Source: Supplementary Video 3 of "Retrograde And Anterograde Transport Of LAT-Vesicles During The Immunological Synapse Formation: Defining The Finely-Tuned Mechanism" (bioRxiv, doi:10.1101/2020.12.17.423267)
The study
LAT is a transmembrane adaptor in T-cell receptor signalling, found at the plasma membrane and on intracellular membranes. The authors use human Jurkat T cells to test what four trafficking proteins (Rab6, syntaxin-16, VAMP7 and GMAP210) each do in LAT transport when a T cell is activated and forms an immune synapse.

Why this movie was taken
It is one of three live TIRF movies pairing LAT with a different trafficking protein; here the partner is the small GTPase Rab6A. A Jurkat cell co-expressing Rab6A-GFP (green) and LAT-mCherry (red) sits on a coverslip coated with activating anti-CD3ε and anti-CD28 antibodies, which stands in for the synapse. TIRF mainly shows fluorescence close to the coverslip. Panels, by the printed labels: left Rab6-GFP, middle LAT-mCherry, right merge (the written legend gives LAT on the left). One frame every 5 s; the clock runs from 00:00 to 10:00 (min:s). Scale bar 5 µm.

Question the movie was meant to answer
Where are the LAT and Rab6 signals near the activating surface, how do they change over time, and how do they relate to each other?

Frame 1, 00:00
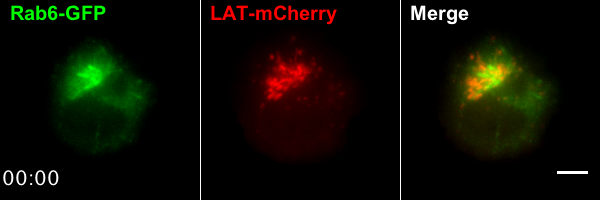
This Jurkat T cell is meeting a coverslip whose anti-CD3ε and anti-CD28 antibodies trigger its receptors as an antigen-presenting cell would. LAT, once phosphorylated by ZAP-70, scaffolds downstream signalling at the plasma membrane, but the cell also keeps an intracellular store. Rab6 cycles between cytosol and membranes. In other work it serves endosome-to-Golgi retrieval, including that of LAT, and also marks carriers leaving the Golgi for the surface. The movie asks whether LAT and Rab6 share compartments, and whether those compartments move or disperse as the synapse matures.

At the start, the cell holds most of its visible LAT in a store on one side: a dense cluster of puncta and short tubules, with a few vesicles scattered beyond it. Rab6 concentrates there too, in a compact, ribbon-like structure that is probably the Golgi, over a haze of probably cytosolic Rab6. The two overlap only partly: LAT puncta extend around the Rab6 core, so some probably sit in endosomes. The large Rab6-poor area beside it is probably the nucleus, implying that the signal reaches deeper than a strict TIRF layer. Surface LAT is faint and even, without obvious microclusters. The store's closeness to the contact fits Golgi polarisation toward the synapse, but one frame cannot show that it moved there.

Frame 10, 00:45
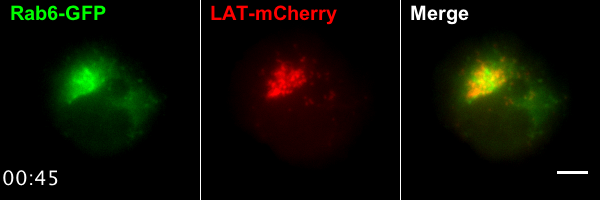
The cell is remodelling its LAT store within seconds, drawing it closer around the Rab6 compartment rather than dispersing it. LAT's looser outlying puncta and tubules give way to a denser cluster, and its overlap with Rab6 looks broader by 00:45. Probably endosomes are gathering around the Golgi, although membranes shifting in depth could also make the two signals coincide.

The Rab6 compartment also sends out a thin tubule along the edge of the presumed nucleus. It is clear from 00:10 to 00:30 and has largely gone by 00:40. A short LAT-bearing element lies near its base at 00:10–00:20, so the two may share a carrier, but LAT does not visibly fill the tubule. Motors on microtubules probably pull such tubules out; retraction, fission or leaving focus could each explain its loss.

Small LAT vesicles persist beyond the store, some grouped. Surface LAT remains faint and even, so no delivery to the synapse is evident yet.

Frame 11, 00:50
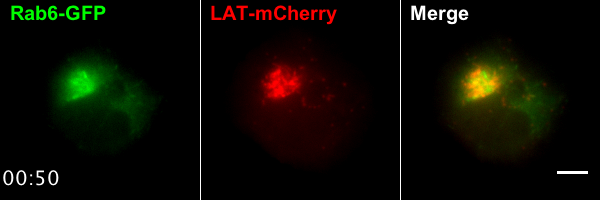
The Rab6 compartment and the LAT store jump together in this 5 s step, by about 0.6 µm away from the scattered LAT vesicles. Those vesicles hold their places, so the move is not a shift of the whole cell. It suggests that the two membranes are physically linked, perhaps through dynein and microtubules near the centrosome; it does not show that they are a single compartment. LAT's cluster loses its protruding edge on the vesicle side, and its centre now lies within about 0.1 µm of Rab6's, with LAT-rich spots still at the margin.

Rab6's core now resolves into short, bright ribbons or tubules, as expected of Golgi elements. The Rab6 haze and small puncta elsewhere in the cell fade by about a third at the same time, so a slight shift in depth could account for the sharpening and the more compact look. LAT vesicles still lie outside the store, and surface LAT remains faint and even, so the contact shows no detectable gain of LAT.

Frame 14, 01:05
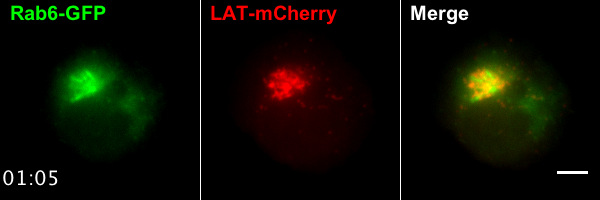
The LAT store keeps exchanging shape at its edge while the Rab6 compartment beneath it holds together. LAT-bearing membrane reaches out from the side facing the scattered vesicles as a short projection at 00:55, longer and more broken at 01:00. By 01:05 that side is a looser fringe of puncta. This fits tubules or vesicles moving along microtubules to or from the store, but 5 s sampling cannot give their direction or show fission. Rab6 shows only diffuse signal along the projection, so its membrane is probably endosomal or carries little Rab6.

The Rab6 core keeps its straight border beside the presumed nucleus, and its short arms shift only slightly, as expected of a stable Golgi ribbon. LAT still overlaps it broadly, with LAT-rich spots around it. The Rab6 haze is back to its earlier level by 01:05, which supports a brief change of imaged depth at 00:50; LAT's smoother outline then was also temporary.

Separate LAT vesicles rearrange between frames, one briefly elongating at 00:55, yet surface LAT stays faint, with no detectable delivery.

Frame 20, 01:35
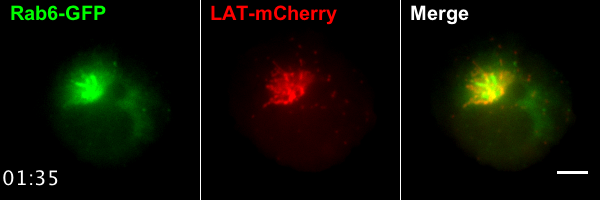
The cell is reorganising both compartments into a radial array, probably along microtubules converging near the centrosome. LAT's store changes from packed puncta into tubules: a thin one reaches toward the nearby cell edge at 01:20, more become distinct by 01:25–01:30, and by 01:35 they fan outward from the cluster. Motors probably stretch LAT-bearing endosomes or Golgi-derived membranes along these tracks, although the membranes moving nearer the coverslip could also make existing tubules clearer.

Rab6 meanwhile loses its bright arm beside the presumed nucleus. The arm persists to 01:20, shortens to a spot by 01:25, and has merged with the core by 01:35, leaving a brighter hub with short arms. The Golgi ribbon is therefore less stable than the last note suggested. LAT overlaps this hub, but its tubules extend beyond it with little Rab6, so the compartments seem to share an organisation without being identical. Scattered LAT vesicles persist, and surface LAT still shows no clear gain.

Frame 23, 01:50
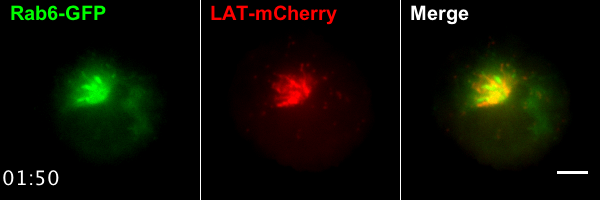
The LAT store's radial tubules prove short-lived, while the Rab6 hub they surround lasts longer. LAT tubules still fan out at 01:40, one bent or looped beside the presumed nucleus and another reaching away from it. By 01:45 most have drawn back into a compact cluster, leaving a thin one, and by 01:50 LAT again forms short fingers converging on the store's inner side. Such turnover within 5–10 s fits motors pulling membrane out along microtubules against tension or opposing motors, though tubules may also have broken off or left focus.

Rab6 keeps two stubby arms throughout, and by 01:50 it extends another along the nuclear border, where an arm was lost earlier. LAT overlaps this new arm but lies partly beside the others, suggesting closely apposed membranes with some shared elements, perhaps Golgi interleaved with endosomes.

Separate LAT vesicles look dimmer by 01:50, but surface LAT shows no matching rise, so their fusion there cannot be inferred.

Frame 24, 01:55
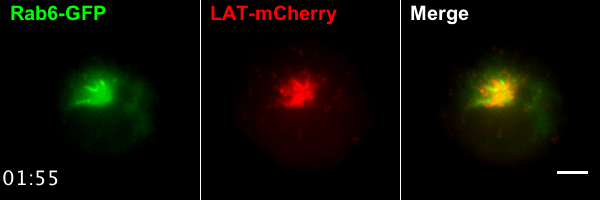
The Rab6 hub and LAT store jump together in this 5 s step, by about 0.7–0.9 µm toward the middle of the contact, while the contact outline moves by less than 0.2 µm. This points to movement of linked membranes inside the cell, perhaps with the centrosome. Rab6's arm along the nuclear border lengthens and tapers into a thin tubule, but its tip stays nearly in place, so much of the stretch probably comes from the hub moving away from a held or trailing tip. Its two other main arms persist.

LAT's fingers on that side shorten into a compact, spiky cluster, and a small LAT loop replaces the long outer tubule. The outer Rab6 arms are left with relatively little LAT, although the two still overlap broadly at the hub. This favours closely apposed compartments over uniformly mixed tubules.

The Rab6 haze, the patch across the cell and, more modestly, both hubs fade together, so a small change in focus or depth contributes. Small LAT vesicles around the store and toward the cell edge are distinct again, so their dimming at 01:50 was probably not lasting loss by fusion. Surface LAT stays faint, with no detectable delivery.

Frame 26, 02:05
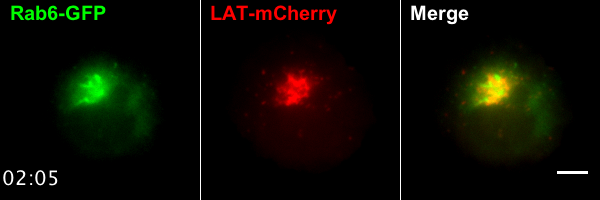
The Rab6 hub and LAT store swing back together while their outlines change separately. Both drift by about 0.8 µm toward the nearby flank of the cell, undoing most of their jump at 01:55, while a faint LAT-bearing element under the presumed nucleus stays put. The move is therefore unlikely to be whole-cell drift, and suggests that the compartments are physically coupled, perhaps through microtubules and the centrosome.

LAT's loop is gone by 02:00, when slender fingers still radiate, and by 02:05 most have drawn in or left focus, leaving a dense cluster. Rab6 keeps its main arms, although the one along the nuclear border becomes shorter as the hub returns. Rab6-rich knobs show through gaps in LAT, as expected of interleaved membranes.

A small Rab6 element beyond the hub lies progressively farther toward the cell edge, without visible LAT. If it is one object, it moved about 2 µm in 10 s, consistent with a motor-driven carrier. LAT vesicles rearrange, but surface LAT shows no clear gain.

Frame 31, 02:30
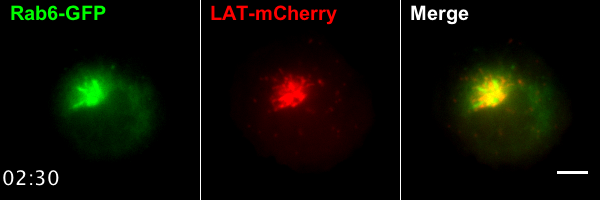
The LAT store returns to a radial form, and its membrane again follows the Rab6 arm along the nuclear border. LAT is a lobed, compact cluster through 02:15. Fine tubules then emerge, mainly on the side away from the presumed nucleus, and are clearest at 02:25–02:30. Meanwhile LAT concentrates on the nuclear side and by 02:30 spreads along that border. Rab6's arm there is longest at 02:15–02:20, with little LAT at its tip, then shortens, so the overlap broadens from both sides. Repeated extension around a lasting hub fits motors pulling membrane along centrosomal microtubules; it does not show net export.

The small Rab6 element near the cell edge stays roughly in place, apart from elongating briefly at 02:20. If it is the earlier carrier, it has paused or docked. Rab6's patch across the cell fades modestly. Some LAT vesicles shift while others barely move, and surface LAT shows no clear gain.

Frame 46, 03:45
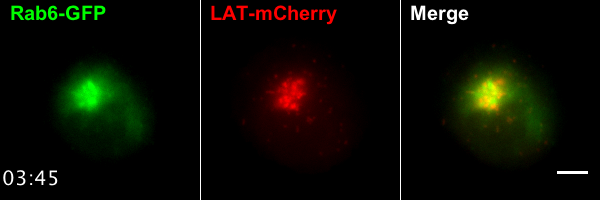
The LAT store passes from a fan of tubules to a compact cluster, and then the contact itself contracts. LAT extends farthest along the nuclear border at 02:40, while slender tubules reach the opposite way. At 02:55–03:00 a straight LAT tubule about 3 µm long lies on the flank away from the nucleus, apparently separate from the cluster at 03:00 and gone by 03:05. By 03:10 LAT is a rounder mass. Rab6's arm along the border shortens over the same period, so both compartments draw in together, and their overlap is now much closer than at the start, with centres roughly 0.2 µm apart or less. Extension does not stop: at 03:20 a thin LAT tubule runs along the border, near a faint Rab6 strand.

Between 03:30 and 03:45 the LAT-bearing contact loses about 15% of its area, from about 310 to 265 µm², and its crisp scalloped rim fades. LAT dims and breaks into knobs, the Rab6 hub loses its arms, and the nuclear shadow partly fills in, while LAT vesicles beneath the presumed nucleus become more distinct. Probably the cell edge pulls back while the imaged layer shifts closer to the coverslip. Real fragmentation remains possible, but surface LAT does not rise, so the store has not visibly emptied into the synapse.

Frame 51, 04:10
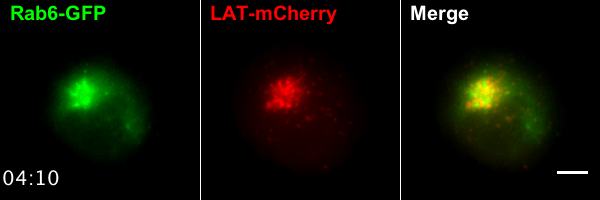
The LAT store rebuilds its radial form within about 15 s, so its breakup into knobs at 03:45 was not lasting fragmentation; reversible rearrangement or a change in imaged depth explains it better. LAT is still lobed at 03:50, puts out short spikes at 03:55, and by 04:00 spreads fine tubules both toward the nearby cell edge and away from it. By 04:10 the edge-facing side is knobbly again, while slender tubules persist on the opposite side. The Rab6 hub beneath stays compact, regaining short, stubby arms that LAT outreaches, again suggesting a shared organising centre, probably centrosomal microtubules, with only partly shared membranes. The contact does not re-spread fully: it stays mostly near 255–280 µm², so the edge's withdrawal lasts longer than the store's change.

A small LAT cluster beneath the presumed nucleus holds its place within about 0.5 µm throughout, probably endosomes tethered near the contact. Discrete Rab6 puncta also appear: one at 04:05 in the patch across the cell, a punctum there again at 04:10, when others show near the hub. They carry no obvious LAT and are probably Rab6 carriers entering the imaged layer, though their origin is not seen. Surface LAT shows no clear gain.

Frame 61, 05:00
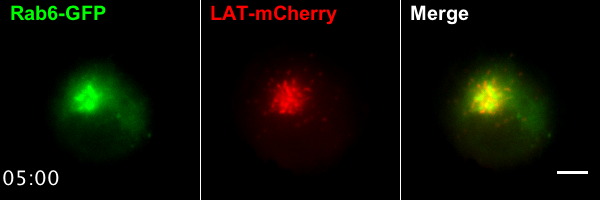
The LAT store and Rab6 hub stay coupled while LAT membrane at the rim keeps turning over. LAT's slender tubules on the side away from the cell edge shorten through 04:25–04:35, leaving a more compact cluster at 04:45. By 05:00 LAT again radiates as short rods around Rab6. Both compartments also shift by somewhat under 1 µm toward the cell centre, mostly after 04:45, as Rab6's arms draw into a more tapered, ribboned core. The contact outline moves only about 0.3 µm, so this again suggests linkage, perhaps through centrosomal microtubules.

Across the cell, Rab6 puncta come and go until 04:25; from 04:35 one remains near the nuclear border without obvious LAT. It creeps about 1.2 µm toward the hub in 25 s, together with the tip of the Rab6 patch, which is slow for motor transport and fits a tethered carrier moving with its surroundings.

The LAT cluster beneath the presumed nucleus keeps its position to 04:55, then loses about half its brightness at 05:00. Other scattered LAT vesicles also become fewer. They may have moved toward the store or left the imaged layer; without a clear rise in surface LAT, their fading is not evidence of delivery to the synapse.

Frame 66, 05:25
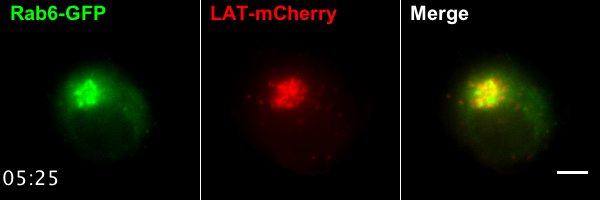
The LAT store draws in its radial membranes while the Rab6 hub opens into a coarser ribbon. LAT's short rods are still splayed at 05:00–05:05, then shorten into a dense, knobby cluster by 05:20–05:25. Rab6's core, almost solid at 05:05, shows gaps between bright strands from 05:10, with a knob on its nuclear side that persists to 05:25. LAT still overlaps it unevenly, again suggesting interleaved membranes. Both end about 0.8 µm closer to the nearby cell edge, undoing most of their earlier inward shift, while the contact outline moves only about 0.3 µm. Whole-cell movement therefore explains only part of it. The Rab6 punctum near the nuclear border also moves, by about 1.7 µm, partly in the same direction.

LAT vesicles are redistributed: those beneath and beside the presumed nucleus mostly vanish by 05:10, an elongated one appears away from the hub at 05:20, and by 05:25 others lie near both flanks and the far edge. Some may be carriers moving outward, but their paths are not resolved. The Rab6 haze drops and the nuclear shadow sharpens at the same 05:10 step, so a change in imaged depth probably accounts for much of the loss. Surface LAT shows no clear gain.

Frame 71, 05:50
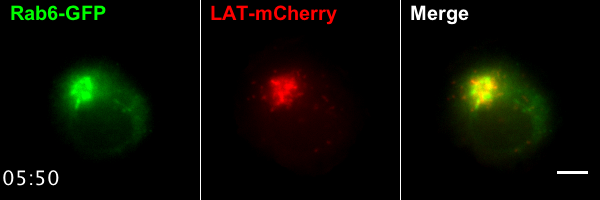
The Rab6 hub appears to launch a tubular carrier toward the opposite side of the cell. A short spike leaves the hub at 05:40 and becomes a tubule of roughly 2–3 µm skirting the nuclear border by 05:45. At 05:50 the tubule's base is no longer visible, and a strand about 2.7 µm long starts where its tip had been, ending beside the long-lived Rab6 punctum. If these are one membrane, its tip advanced nearly 3 µm in 5 s, about 0.5 µm/s, which fits kinesin-driven movement along a microtubule, as for Rab6 carriers in other cells (PMC7710357); fission itself is not resolved. LAT along the strand is no higher than beside it, so it is probably Rab6 traffic carrying other cargo; a short LAT rod lies parallel, roughly 1 µm away. The punctum has barely moved since 05:25 and may mark a docking or pausing site.

Rab6's knob on the nuclear side also lengthens into a short stalk by 05:50. LAT tightens, then regains short spikes, and both compartments drift by nearly 1 µm toward the nearby edge, still coupled. LAT vesicles rearrange around the store, but surface LAT shows no clear gain.

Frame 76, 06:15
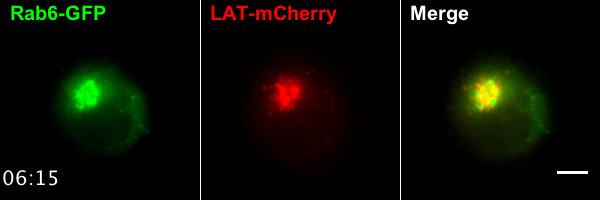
The Rab6 carrier travelling across the cell slips from view while the hub pulls its own protrusion back in. By 05:55 the strand has advanced only about 0.5 µm more and lines up with the long-lived Rab6 punctum; by 06:00 it is gone but the punctum remains. The carrier may have passed on, broken up or left the imaged layer, so docking at the punctum is not shown. From 06:00 a small Rab6 element is clearer at the far cell edge, becoming a short strand by 06:15. It could be a carrier reaching the periphery, but no continuous path links it to the earlier strand, and it has no obvious LAT. Another Rab6 punctum brightens across the cell at 06:10–06:15, within about 0.5 µm of a faint LAT vesicle.

Rab6's stalk shortens stepwise from 06:00 and is a rounded lobe by 06:15, favouring retraction over release. LAT's spikes also draw in, and both compartments shift roughly 1 µm toward the nucleus while the contact outline hardly moves, so they remain coupled. Most LAT vesicles across the cell fade, without a clear gain in surface LAT.

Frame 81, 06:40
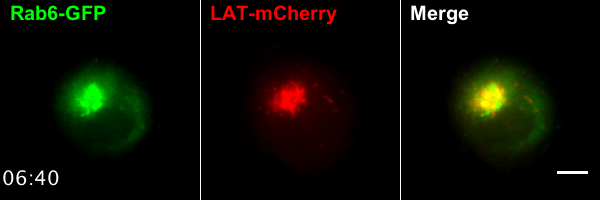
A Rab6-bearing spot and a LAT vesicle now share one place across the cell, and a LAT rod follows there, the clearest sign so far of a mixed carrier. At 06:20–06:25 a bright Rab6 punctum and a LAT punctum lie within about 0.3 µm of each other. At 06:30 a LAT rod nearly 2 µm long occupies the site, along the nuclear border, and at 06:35 a Rab6 punctum sits on its inner end before fading by 06:40. A LAT endosome may be stretching into a tubule with Rab6 on part of it, or a Rab6 carrier may touch it briefly. The rod barely moves in 10 s, as if paused.

The LAT store again pushes out short fingers toward the nuclear side at 06:25–06:30, then draws them back, leaving a dense, spiky cluster by 06:40. Rab6's hub closes its gaps and becomes more solid, with short arms. Overlap stays broad. Both drift by less than 1 µm toward the nucleus, but the contact outline moves much the same way, so cell movement may explain most of this.

At the far edge, the Rab6 strand gives way by 06:20 to a spot, and at 06:25 one lies just beyond the cell's main Rab6 outline. Faint LAT extends that far, so a thin membrane protrusion is likely, which weakens my reading of an internal carrier arriving. Surface LAT shows no clear gain.

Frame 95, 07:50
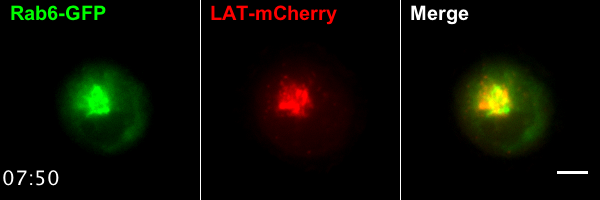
The contact continues to tighten, and the Rab6 hub and LAT store end up nearer its centre. The LAT-bearing disc falls from about 240 to 220 µm², and a faint, folded LAT-bearing membrane becomes visible outside it from about 06:55, probably plasma membrane left ruffled as the adherent edge draws in. From 07:25 to 07:50 hub and store move together by about 1.2 µm toward the middle of the contact, while the outline moves about 0.4 µm.

The LAT rod along the nuclear border stays within about 0.6 µm of its place until 07:05, thickening and turning, then is gone by 07:10. It was therefore held for about 35 s, longer than a brief pause. At 06:50 thin LAT elements line up between it and the hub, perhaps on a shared microtubule. A LAT punctum lies nearer the far edge by 07:15; whether it came from the rod is not shown.

Rab6's arm toward the nucleus draws in by 07:05, and the hub becomes wedge-shaped by 07:40–07:50. LAT's fine spikes give way to thick lobes, and its centre now lies about 0.3 µm to one side of Rab6's, so the two are beginning to separate. Surface LAT brightens slightly along with the store and the Rab6 haze, so depth or the tighter contact explains it better than delivery.

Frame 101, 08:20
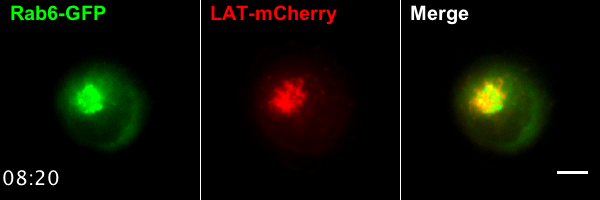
The LAT store and Rab6 hub move together away from the presumed nucleus while both change form. From about 08:05 they shift roughly 1.5 µm toward the nearby cell edge. The cell outline shifts the same way by less than half as much, so whole-cell movement explains only part of this. The rest fits both membranes being carried together, probably by a moving centrosome and its microtubules.

As they move, Rab6's wedge rounds into a compact, knobby mass, so its straight base along the nuclear border was temporary, and any packing against the nucleus did not last. LAT becomes lopsided: a dense core remains over Rab6, while looser lobes separate on the opposite side, where a small loop is visible by 08:20. A hazy LAT patch persists on the nuclear side, probably deeper membrane left out of focus.

The LAT punctum at the far edge disappears by 08:00, with its fate unresolved. Rab6's arc across the cell persists, and surface LAT shows no clear gain.

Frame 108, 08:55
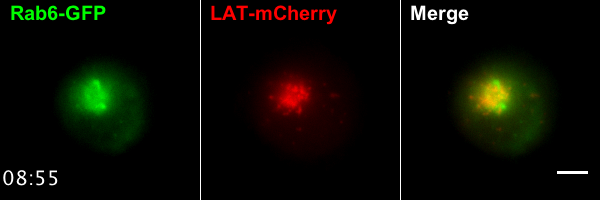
The LAT store and Rab6 hub dim together in one 5 s step, between 08:25 and 08:30, LAT by about a quarter, as the Rab6 arc across the cell fades. The folded LAT-bearing membrane that surrounds the contact at 08:25 vanishes in the same step, leaving a soft, featureless edge, while LAT vesicles beneath the nucleus become more distinct. The imaged layer has therefore probably shifted toward the coverslip, or the cell has changed shape, as around 03:45. Rapid release of both membranes is less likely, since surface LAT falls too.

The hub persists, and two Rab6-rich knobs stand out at opposite margins through 08:55, with relatively little LAT. LAT instead occupies the core and a fringe of puncta, and its centre now lies about 0.4–0.5 µm from Rab6's, supporting interleaved compartments with distinct domains. Both shift by 0.8–0.9 µm, mainly sideways along the nuclear border; the outline moves less than half as far, so they remain coupled.

Across the cell, a small ring or cluster of LAT vesicles is visible at 08:45–08:50, becoming a compact, elongated spot by 08:55, perhaps an endosome changing shape. One Rab6 punctum there barely moves from 08:40, without obvious LAT, and is probably a paused carrier.

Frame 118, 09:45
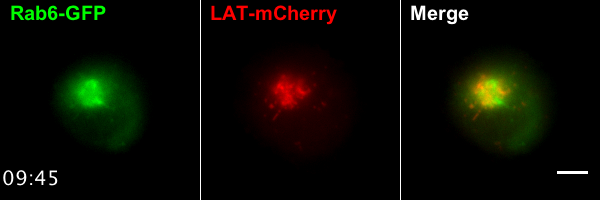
The cell appears to send a LAT carrier outward beneath the nucleus while the store reshapes. Two LAT elements lie below the hub, holding their places from 09:10 to 09:35. At 09:40 a single LAT rod about 1.8 µm long replaces them, slightly farther out, and at 09:45 a similar rod lies nearly 3 µm farther toward the far cell edge. If it is one object it moves at about 0.5 µm/s, as expected of kinesin on a microtubule. It carries no distinct Rab6; whether the two elements merged into it is not resolved.

The store lengthens toward the nearby cell edge by 09:10, with a thin spike at 09:20, then is rounder by 09:30. Another LAT rod about 2 µm long lies across the nuclear border at 09:10–09:25, and at 09:45 a straight rod points from the hub's opposite flank. These are probably tubular carriers pausing on centrosomal microtubules.

Rab6's nuclear-side knob tapers into a thin tail by 09:30, which has shortened by 09:45, while LAT stays sparse there. LAT and Rab6 centres lie about 0.5–0.6 µm apart, so the compartments are now clearly offset. Both shift about 1 µm toward the nearby edge, but the contact outline moves about 0.7 µm the same way, so this is mostly cell movement. Surface LAT shows no clear gain.

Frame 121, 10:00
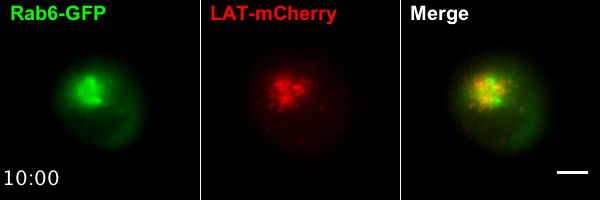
The LAT store ends the movie still putting out and withdrawing membrane around a steady Rab6 hub. The LAT rod on the hub's flank stays within about 0.7 µm of its place at 09:45–09:55, looking shorter at 09:50, and by 10:00 is gone, with short fingers nearer the cluster. It may have drawn in, but neither inward movement nor fusion is resolved. The LAT carrier beneath the nucleus reaches no farther than its 09:50 position near the far edge, then lies about 1 µm back by 09:55–10:00, as if stalled or reversing. On the other flank a thin LAT line about 2 µm long appears only at 09:50, leaving puncta.

A very faint Rab6 streak follows the flank rod at 09:45 and 09:55, so some LAT carriers may hold a little Rab6, although signal bleed-through is possible. Rab6's bright nuclear-side knob persists with little LAT.

Over ten minutes, LAT and Rab6 membranes stay coupled, but their overlap changes: loose at the start, closest from about 02:30 to 06:30, and looser again by the end. The contact loses roughly 30% of its area, and the store comes to lie nearer its centre. The store neither disperses nor visibly enriches surface LAT, though small or rapidly recycled deliveries could go undetected.

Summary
This Jurkat T cell, activated through anti-CD3ε and anti-CD28, keeps most of its visible LAT in a pericentral store around a Rab6 hub, probably Golgi with neighbouring endosomes. From 00:00 to 00:50 loose LAT puncta gather around Rab6. The store then alternates between compact clusters and radial tubules (fans at 01:35, 02:30 and 04:00–04:10), as expected if motors pull membrane along microtubules converging near the centrosome. Hub and store swing to and fro together by about 0.6–1.6 µm (00:50, 01:55–02:05, 07:25–08:20), further than the cell outline moves. The contact, about 310 µm² at first, contracts abruptly around 03:30–03:45 and then slowly, to about 220 µm² by 07:30; a folded LAT-bearing rim surrounds it until 08:25. The hub comes to lie nearer its centre (about 3.7 to 2.1 µm away). Rab6 sends a LAT-free tubule across the cell at 05:40–05:50. A LAT rod, touched by Rab6 at first, is held in place at 06:30–07:05, and another LAT rod runs outward at 09:40–09:45. Joint dimming at 03:45 and 08:30 probably includes altered imaging depth. At 10:00 hub and store persist, and surface LAT has not risen.

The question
The movie answers this partly. Near the activating surface, LAT and Rab6 concentrate in one region and overlap broadly but incompletely, and the overlap changes: their pixel correlation averages about 0.65 in the first minute, 0.8 from 02:00 to 07:00 and 0.66 in the last, when their centres lie about 0.5 µm apart. Both remodel within 5–10 s and move together. Away from the store, only about 7% of LAT puncta coincide with a Rab6 punctum, against 2% expected by chance; the same count in the paper's VAMP7 movie gives about 30%. So the movie supports closely apposed, partly shared compartments, with few LAT vesicles carrying visible Rab6, the mixed spot at 06:20–06:25 being an exception. This still fits retrieval of LAT to the Golgi by the Rab6/syntaxin-16 route reported elsewhere (PMC6599081), which need not leave Rab6 on every LAT vesicle. Net transport and delivery to the synapse are not shown. Surface LAT stays faint, though bleaching, rapid recycling or small deliveries could hide a gain, and the visible nuclear shadow means overlap may include stacked, deeper membranes.

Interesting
1. LAT's store repeatedly fans out and contracts, and swings with the Rab6 hub, without dispersing, while the contact shrinks around it. This could be a motor tug-of-war on a centrosome settling toward the synapse's centre. The shape cycling and swings are clear; the mechanism is a guess. Image microtubules and centrosome alongside LAT, then inhibit dynein or depolymerise microtubules.

2. Rab6 and LAT seem to leave the hub on mostly separate carriers at similar speed, about 0.5 µm/s: a Rab6 strand without LAT (05:45–05:50) and a LAT rod without Rab6 (09:40–09:45). I am moderately confident that each is one carrier, and not confident of docking or fusion. Faster two-colour volume imaging with LAT released synchronously from the ER would test this.

3. LAT and Rab6 membranes come together early and separate again after about 07:00, leaving Rab6-rich knobs with little LAT. They could be Golgi subdomains interleaved with LAT endosomes that shift as the synapse matures. I am fairly confident of the change, less so that it is not partly depth. Super-resolution imaging with cis-Golgi, trans-Golgi and recycling-endosome markers, plus Rab6 depletion, would test it.

